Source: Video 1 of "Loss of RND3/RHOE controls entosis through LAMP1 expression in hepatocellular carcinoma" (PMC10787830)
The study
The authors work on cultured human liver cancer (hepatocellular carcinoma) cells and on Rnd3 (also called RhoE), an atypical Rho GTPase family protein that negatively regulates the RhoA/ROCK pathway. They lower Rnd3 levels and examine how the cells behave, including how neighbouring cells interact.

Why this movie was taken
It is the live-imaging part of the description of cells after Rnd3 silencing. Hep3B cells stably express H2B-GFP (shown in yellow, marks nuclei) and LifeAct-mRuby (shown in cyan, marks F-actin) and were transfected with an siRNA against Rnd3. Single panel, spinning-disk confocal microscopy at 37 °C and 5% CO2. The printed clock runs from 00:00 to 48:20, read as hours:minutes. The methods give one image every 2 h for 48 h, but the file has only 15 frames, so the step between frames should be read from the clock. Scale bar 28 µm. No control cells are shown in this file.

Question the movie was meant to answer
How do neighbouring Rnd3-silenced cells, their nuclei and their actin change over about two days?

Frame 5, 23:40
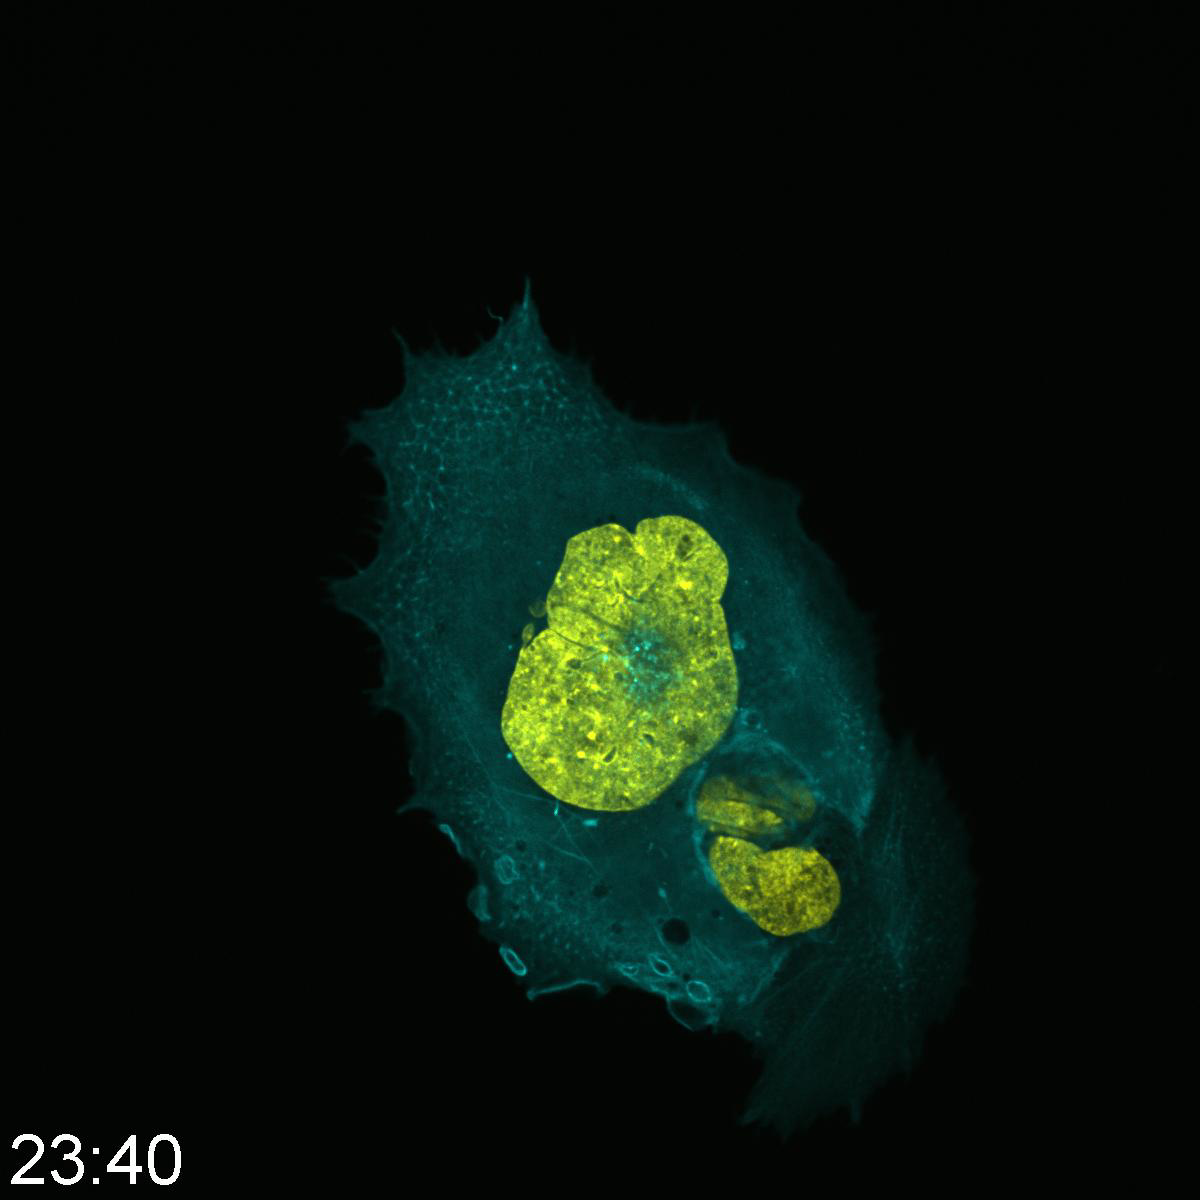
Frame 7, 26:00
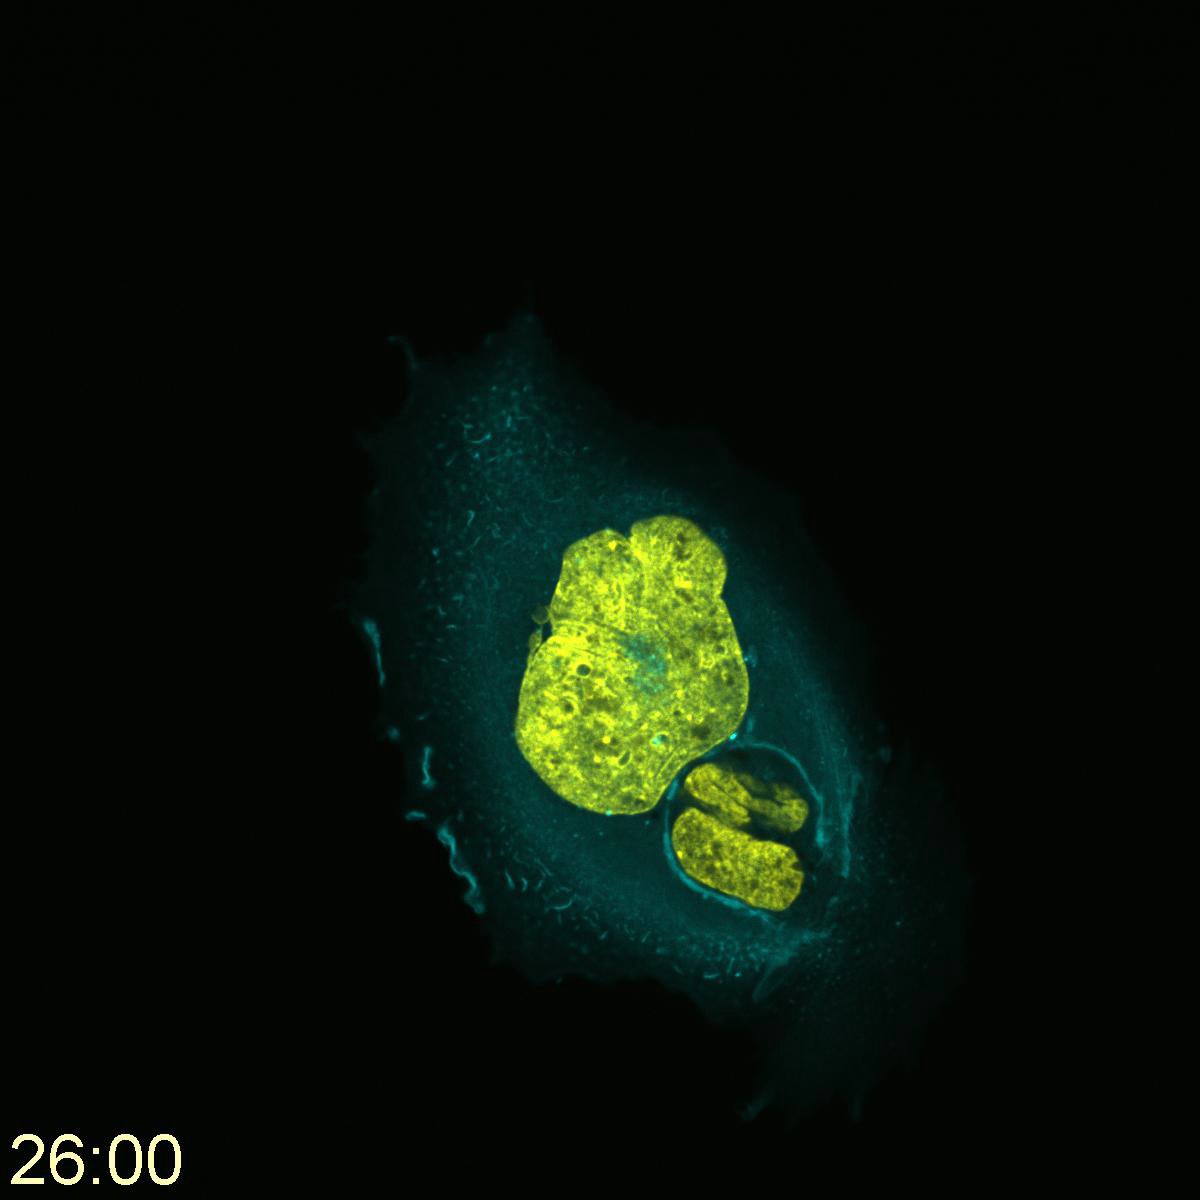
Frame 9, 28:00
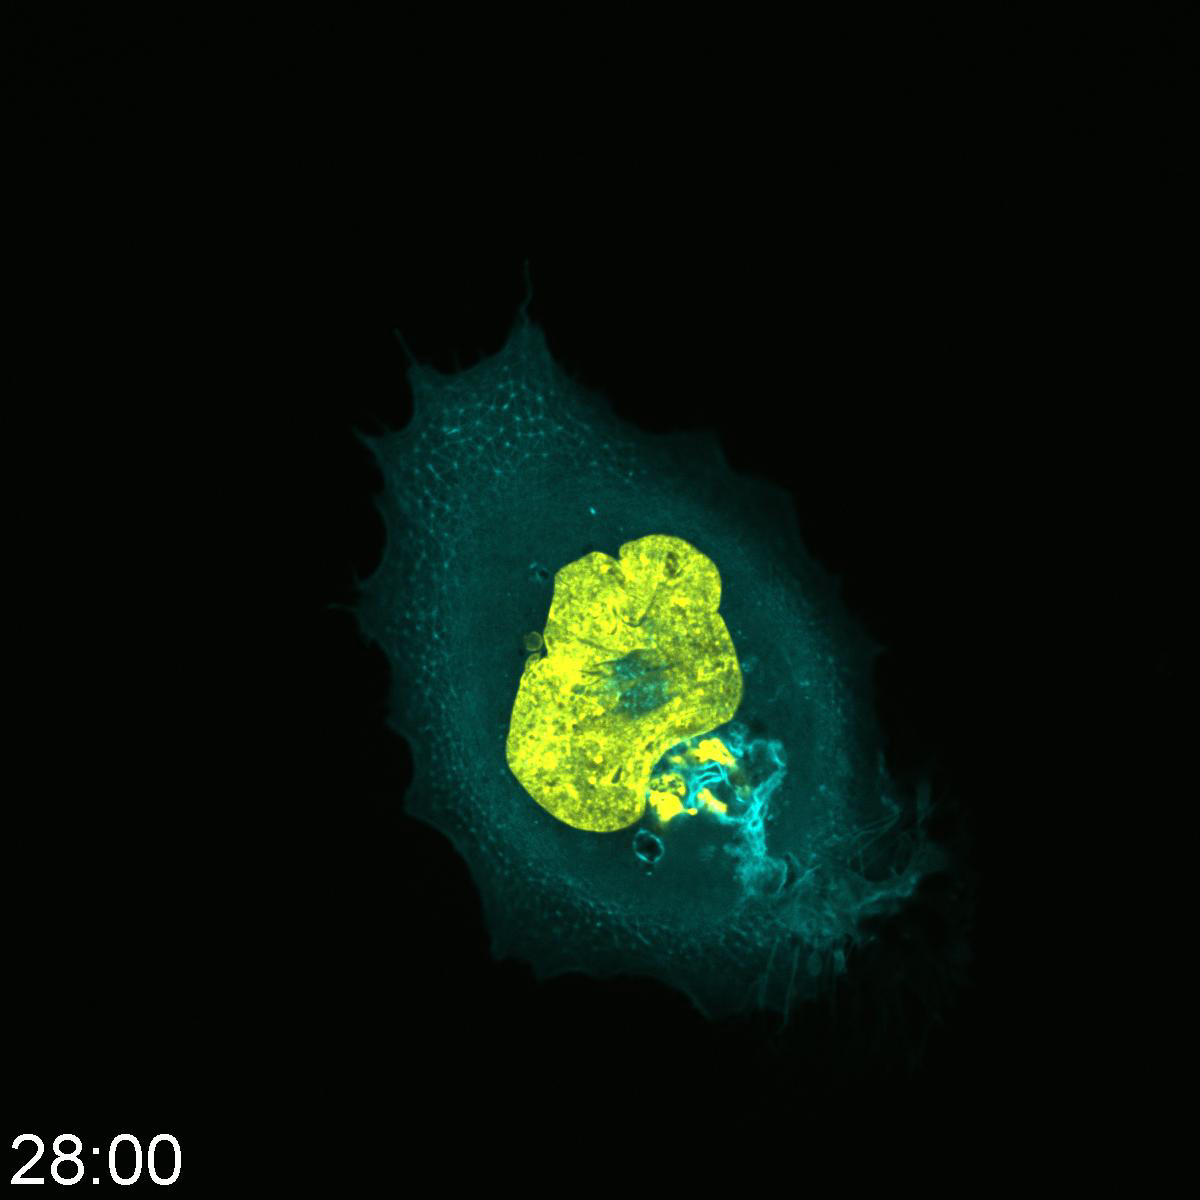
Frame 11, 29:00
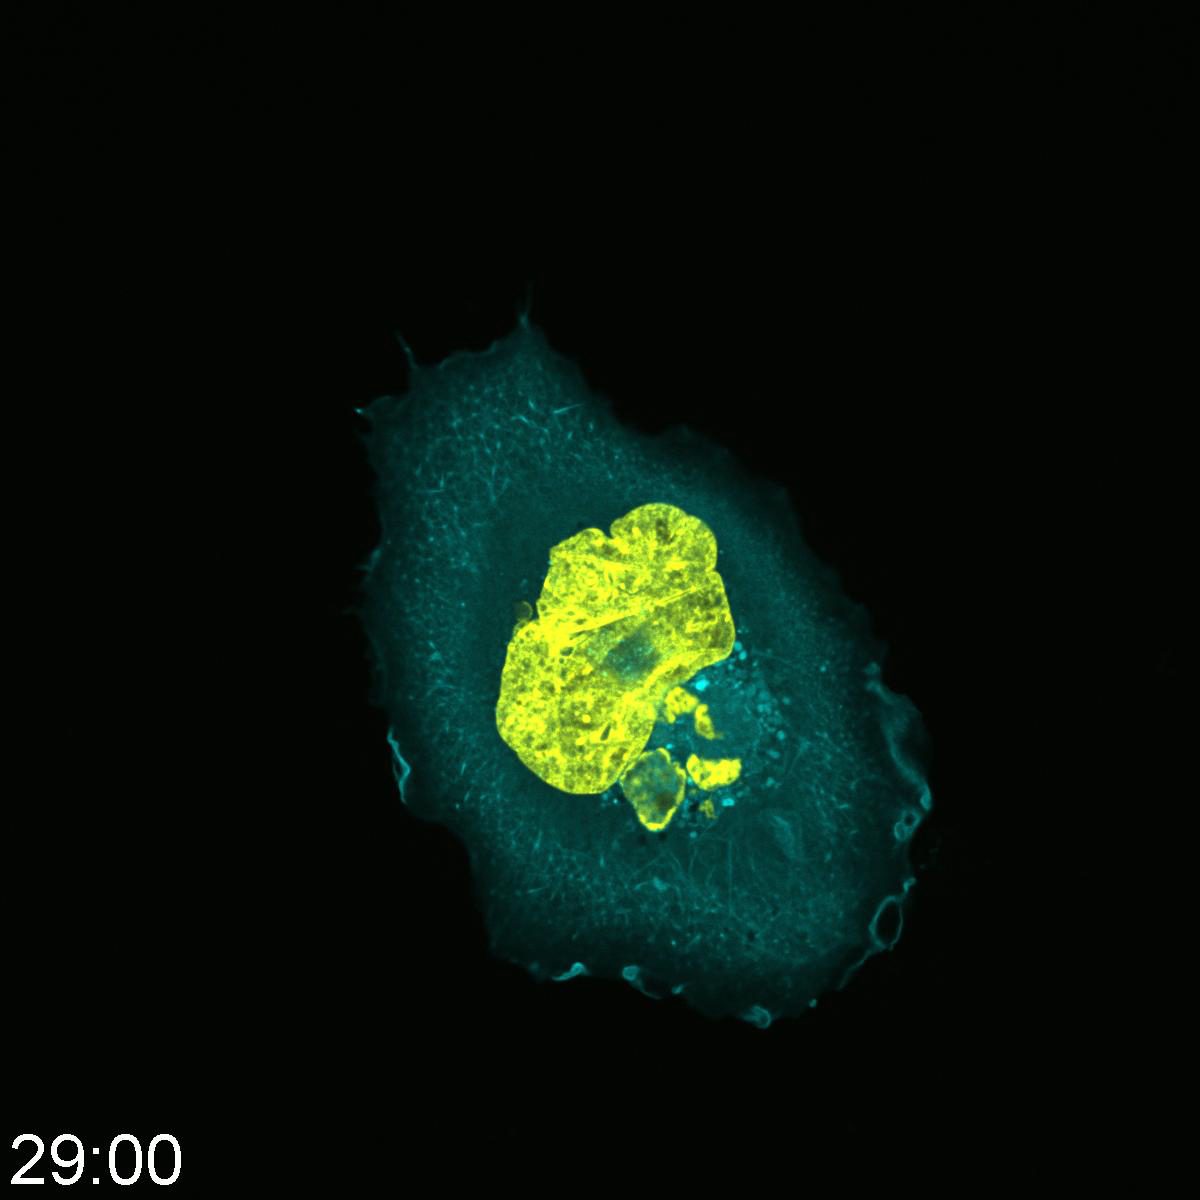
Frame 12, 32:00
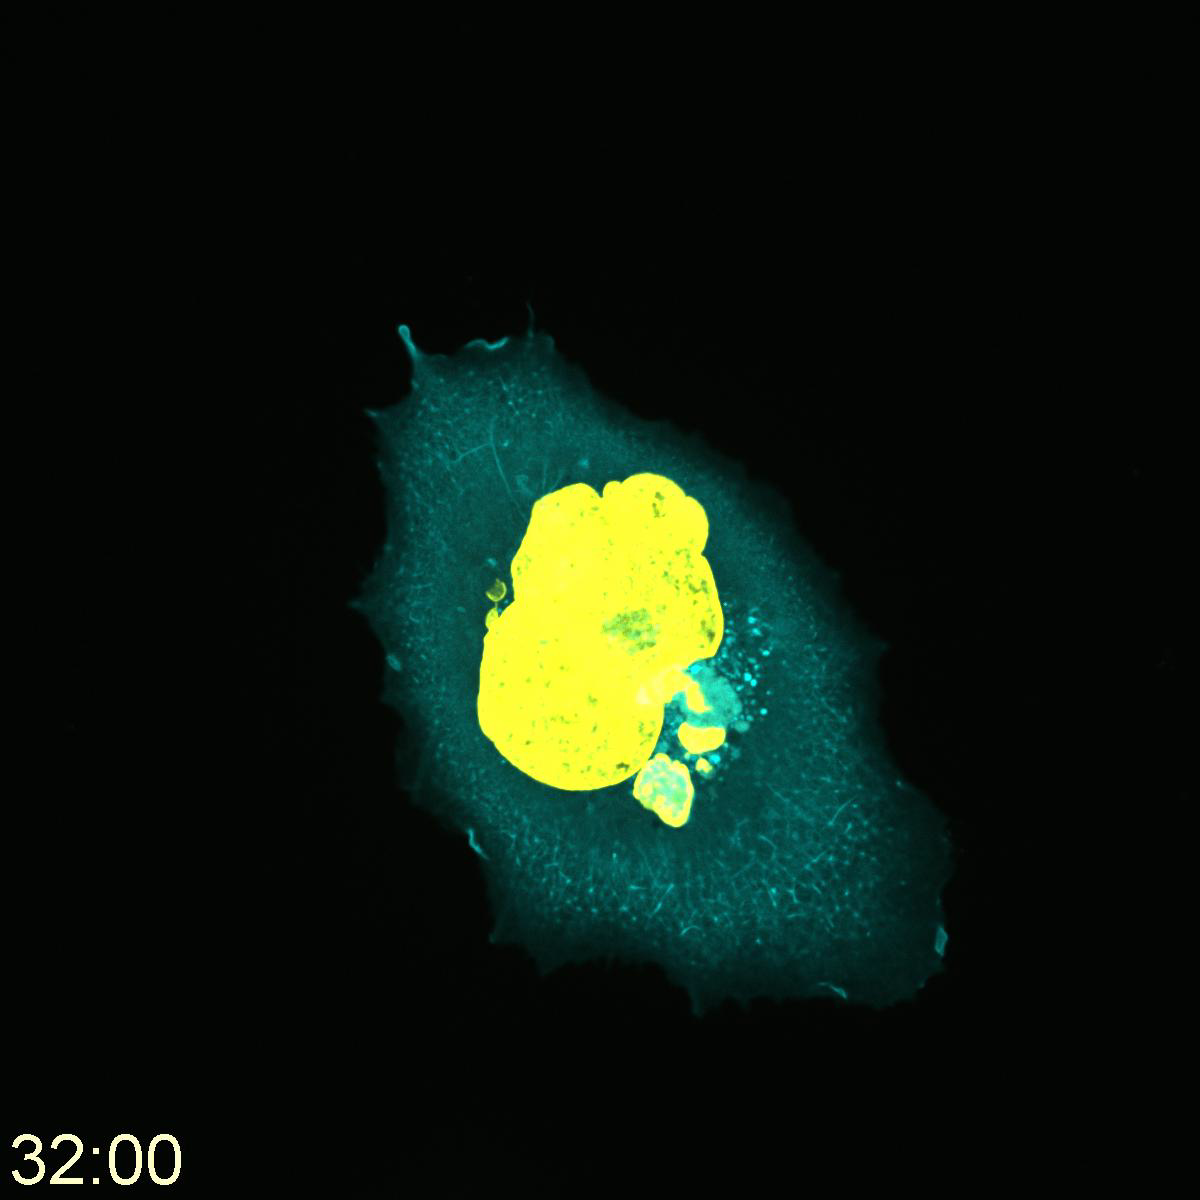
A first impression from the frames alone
The entering cell dies before the cup has visibly closed, and enclosure follows death. Seen: at 27:40 both nuclei have clumped chromatin while collapsed neighbour cytoplasm still lies outside the giant cell. At 28:00 the nuclei are fragments and an actin strand still joins the remains to the outside. At 28:20 some outside material remains; by 29:00 it is gone and host cytoplasm surrounds the remains. Established: in classical entosis a live cell is fully internalised first, and usually dies later inside an entotic vacuole by lysosomal killing. Inference: this looks like a hybrid of live entry, death during entry and closure as corpse uptake. Death might even help release the last outside anchors and permit closure. Cell death could also have been triggered by traction between the host and the outside anchors, or have begun in an already failing cell.

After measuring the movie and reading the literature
Half-swallowed cell dies before its neighbour's cup closes
In the one swallowing event filmed, a liver cancer cell lodged in a giant neighbour was still widely spread outside it one frame before its nuclei clumped and its outer part collapsed, and its remains were fully surrounded only afterwards, so death seems to have come before complete swallowing.

What cannot be tested comes first. There is one event in one movie, with no z-stack, no second colour and no death, membrane or vacuole marker. Closure in three dimensions, the mode of death and every causal step are therefore untested.

Within that limit the first reader's description holds, in 1 of 1 event. In all five frames from 21:00 to 26:00 the giant Hep3B cell holds its neighbour's two nuclei in an actin-lined cup, but a continuous fan of the neighbour's cytoplasm is spread on the substrate beyond the mouth, covering about 900-1,300 um2, and the cup wall looks absent where the fan joins. The nuclei look ordinary: H2B variation 0.27-0.30, nothing above 1.3 times the host nucleus.

At 27:40 nuclear area has fallen from 381 to 208 um2, chromatin is clumped (variation 0.41), and the fan has collapsed to torn processes, with an actin-rich tract still passing through the mouth. At 28:00 the nuclei are fragments and a strand reaches the lip; at 28:20 scraps remain outside; by 29:00 host cytoplasm surrounds the fragments. Focus accounts for the fan's fading at 24:40-26:00 but not for its collapse, because the host's upper-left rim has recovered by 27:40.

Some measurements weaken the case. The brightness score drops back at 28:00 although fragments are visible, summed H2B falls at 27:40, the host rim beside the fan recovers less fully, and wall contrast is uneven around the cup. The decisive interval is 100 min.

Death before full enclosure remains the best reading of this event (about 0.8). Apoptosis-like death followed by corpse uptake is plausible (about 0.6). Whether death freed the anchors, traction killed the cell, or it was failing anyway cannot be told.

The paper prints these frames in Fig. 3A but stages them as internalisation at 21 h and degradation about 2 h later, which the spread fan contradicts. Its SEM panel, called complete internalisation, shows two inner cells exposed in craters, though preparation could explain that.

The nearest opened paper on adherent entosis places chromatin condensation after the cell-in-cell structure has formed. Apoptotic inner-cell death, overtopping and uptake of dying neighbours and lethal nibbling before engulfment are known. What is left as new is the order, in one event: a new case of a known kind, and a correction to how this movie is staged.

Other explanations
1. Sealed before death, as the authors read it. For: round actin-lined cup, deformed host nucleus; no z-stack. Against: spread fan and wall gap at 26:00, material through the mouth at 27:40. About 0.1. It would also need the outside material to lie above or below a closed vacuole.
2. Fan belongs to another cell (third nucleus at 00:00 and 10:20). For: adjacent, same colours, gone by 21:00. Against: the fan occupies the binucleate cell's territory at 10:20, joins the mouth, collapses with its nuclei. About 0.05.
3. Closure severed the nucleated part in the 100-min gap, leaving an anucleate fan. For: fan and nuclei fail in the same gap. Against: bridge across the mouth at 27:40 and 28:00. About 0.05-0.1.
The next two ask WHY it died and overlap the best explanation:
4. Independent death (stress, siRNA, phototoxicity) of a cell merely pressed against the host, then ordinary efferocytosis. For: apoptosis-like nuclei, fast collapse. Against: hours of progressive cupping with normal nuclei. About 0.45, not excluded.
5. Traction or tearing triggered death. About 0.2; no force data or intermediate frame.
6. Focus, bleaching or display change. Rejected for the 27:40 collapse; accepted for the fan's fading at 24:40-26:00.

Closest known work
NEAREST: PMC5624876 (opened, passages): adherent A431 and MCF7 entosis; crater, then a host protrusion covers the invading cell, then five stages after cell-in-cell formation with chromatin condensation at stage III. Same cup and later nuclear collapse. LEFT AS NEW: condensation while the cell is still spread outside an open mouth, in 1 event.
PMC10787830 (opened): same event, read as internalisation then degradation.
PMC5505699 (opened, passages): partial and complete structures in adherent cells; inner cells die by apoptotic or other means inside the vacuole.
PMC7822940 (opened, passages): vacuolar pH and apoptotic versus entotic inner death; internalisation is step 1.
PMC9632905 (opened, passages): senescent tumour cells overtop and engulf whole neighbours; possible efferocytosis of dying cells mentioned. No death-before-closure timing in the passages read.
PMC3409234 (opened, passages): live neighbours wrapped by LIP-expressing cells, sometimes expelled; Rho dependent.
PMC13079925 (opened, passages): fly border cells take lethal bites, chromatin condenses, then other cells engulf. Closest for order; different system and mechanism.
PMC8534218 (opened, passages): cell-in-cell classification; no match found.
Abstracts only: PMC4682117, PMC6695441, PMC5712531.

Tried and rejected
Fan dimming at 24:40-26:00 as an early death sign: rejected, host rim dims at least as much. H2B mass balance: rejected, saturation and ROI clipping. Automatic nuclear segmentation at and after 28:00: failed, fragments merge with the host nucleus. Hand-ROI values after 27:40: inconsistent (fraction above 1.3x host 0.00, 0.39, 0.17), so not used as proof. Raw fan area after 28:00: contaminated by host edge. Rim contrast by angle alone: uneven.

